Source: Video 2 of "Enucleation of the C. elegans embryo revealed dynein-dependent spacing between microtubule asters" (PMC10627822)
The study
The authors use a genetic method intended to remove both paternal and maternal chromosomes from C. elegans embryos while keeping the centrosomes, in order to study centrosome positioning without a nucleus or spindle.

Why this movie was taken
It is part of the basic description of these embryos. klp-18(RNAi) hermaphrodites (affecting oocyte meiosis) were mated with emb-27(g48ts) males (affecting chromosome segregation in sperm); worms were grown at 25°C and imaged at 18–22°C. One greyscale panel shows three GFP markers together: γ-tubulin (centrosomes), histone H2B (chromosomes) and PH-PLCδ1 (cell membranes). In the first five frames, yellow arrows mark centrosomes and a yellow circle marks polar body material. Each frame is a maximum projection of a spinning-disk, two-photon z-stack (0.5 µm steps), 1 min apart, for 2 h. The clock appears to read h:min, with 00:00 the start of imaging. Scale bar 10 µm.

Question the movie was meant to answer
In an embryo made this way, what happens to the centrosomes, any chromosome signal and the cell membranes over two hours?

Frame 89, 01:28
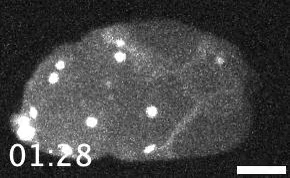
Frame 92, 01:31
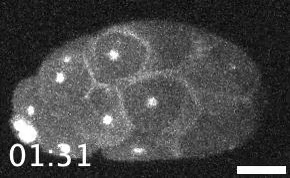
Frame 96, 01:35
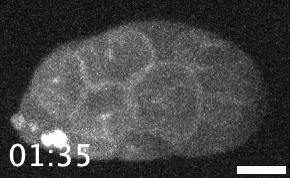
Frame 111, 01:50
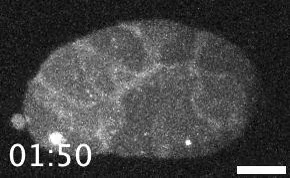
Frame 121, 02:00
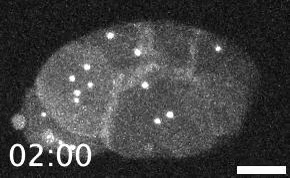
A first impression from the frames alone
One tight γ-tubulin cluster opens into five foci, more than a single centriole pair can supply. Seen: the anterior compartment shows a couple of close puncta at 01:50-01:53, a compact ring-like cluster about 2 µm across at 01:56, and five separate foci of about 1 µm by 02:00. Established: one centrosome normally gives two centrosomes per cycle. Inference: several centrosomes may have been drawn together during the interphase-like state, centrioles may have over-duplicated or separated more than once during the long interval, or the pericentriolar material may have fragmented into acentriolar foci. The odd number and common origin are not explained by the notes' simple separation plus repulsion. Some foci may also have entered from other depths.

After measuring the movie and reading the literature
Five centrosome spots fit two merged cells
In one chromosome-free worm embryo, five centrosome spots appear in a compartment that probably formed when two cells holding three centrosomes between them merged, so one normal doubling would be enough to explain them.

A centrosome normally becomes two per cell cycle, so five foci from one centrosome would be odd. The decisive tests, 3D tracking and a centriole marker, cannot be run on this projected, single-colour movie, so neither cause nor one-to-one lineage is shown.

The end state is real. Five bright foci lie in the large anterior compartment at frame 121, and the same five appear, undiscussed, in the last panel of Fig 1D. The claim that one cluster opens into five is weaker. A blob at frame 116 resolves into two maxima, and by frame 119 the upper focus is already 3.4-4.6 µm from the central pair, with a faint precursor one frame earlier. Several faint foci were separate before the blob.

The claim that a single centriole pair must supply them fails on inheritance. At frames 92-94 this region was two cells, one holding two centrosomes and the other one. Contrast across their shared boundary fell from 21-26 to 5-9 grey levels at frame 100, while a neighbouring boundary stayed at 31-36 until frame 105. Three centrosomes, each doubling once, would give six; five are seen. Across the three countable compartments, 0 of 3 exceed twice their inherited number and 2 of 3 reach it, though the central one shows four at frame 119 and only three at frame 121. This is one embryo and I claim no more than that.

Evidence against my reading: the boundary contrast rises again at frames 110-113, when the control boundary also weakens, so permanent fusion rests on the final rounded outline. The second upper centrosome cannot be tracked (4.02 against a random 95th percentile of 4.3). The lower one gave a near-chance result first, then exceeded all 400 random paths with the other track masked. All five foci are dimmer than a reference focus, but saturated. I therefore put normal doubling after a merger at about 70%, with over-duplication, fragmentation, debris and incomplete merger remaining.

The closest published result is PMC3722485: cytokinesis failure alone is expected to double centrosome number each mitosis, and emb-27 sperm carry extra centrioles. The source paper reports repeated duplication with impaired cytokinesis. None of four other movies covers this stage. What might be new is only that centrosomes from two merging cells gathered before spreading, despite the spacing reported for an earlier stage (Fig S2). One event in projection cannot establish that, so the interest is low.

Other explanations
1. No permanent merger, or a different inherited number (about 12%): part of the boundary loss may be tilt or depth change. For: contrast rises again at frames 110-113. Against: one rounded outline at frame 121 and the lower track. Even with only the two upper centrosomes, the expected maximum is four, so this would need one extra focus from another depth or cell.
2. Over-duplication (about 7%). For: emb-27 sperm can bring extra centrioles, no centriole marker, and the upper focus has no seen origin. Against: 0 of 3 compartments exceed twice the inherited count.
3. PCM fragmentation (about 7%). For: no marker. Against: five compact spots brighten together by frame 121; integrated signal 3,066-4,215 against 5,040 for one top-cell focus. Pixels are saturated, and all five being dimmer than that reference is mildly for this rival.
4. Histone debris in the shared GFP channel (about 4%). For: one colour; debris lies next door. Against: timing matches foci in other compartments.
Overlap of foci at different depths in frames 116-118 is compatible with all of these.

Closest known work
Nearest: PMC3722485 (passages opened). It states that cytokinesis failure alone should double centrosome number each mitosis in one C. elegans cell (2, 4, 8) and that emb-27 sperm deliver extra centrioles. Same: normal doubling in a shared cytoplasm. Different: separase depletion, and no fusion of partly formed cells at a later stage.
PMC10627822 (source, opened): same embryo and end state in Fig 1D; this compartment is not followed.
PMC5714490 (passages opened): extra centrosomes after overexpression of core factors, not needed here.
PMC5278433 and PMC9009770: search listings only, not opened.
Left as new: only a tentative gathering of centrosomes from two merging cells.

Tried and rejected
Following all three inherited foci through the dim frames: the first upper path is strong (5.62), the lower is mixed (4.75 near chance; 4.70 above all random paths with masking), the second upper fails (4.02). Boundary profiles: clipped version, then unclipped with controls; informative only to about frame 105. Focus brightness: saturated, inconclusive. Repeats in four movies: none at the same stage. Duplicated frames: none.

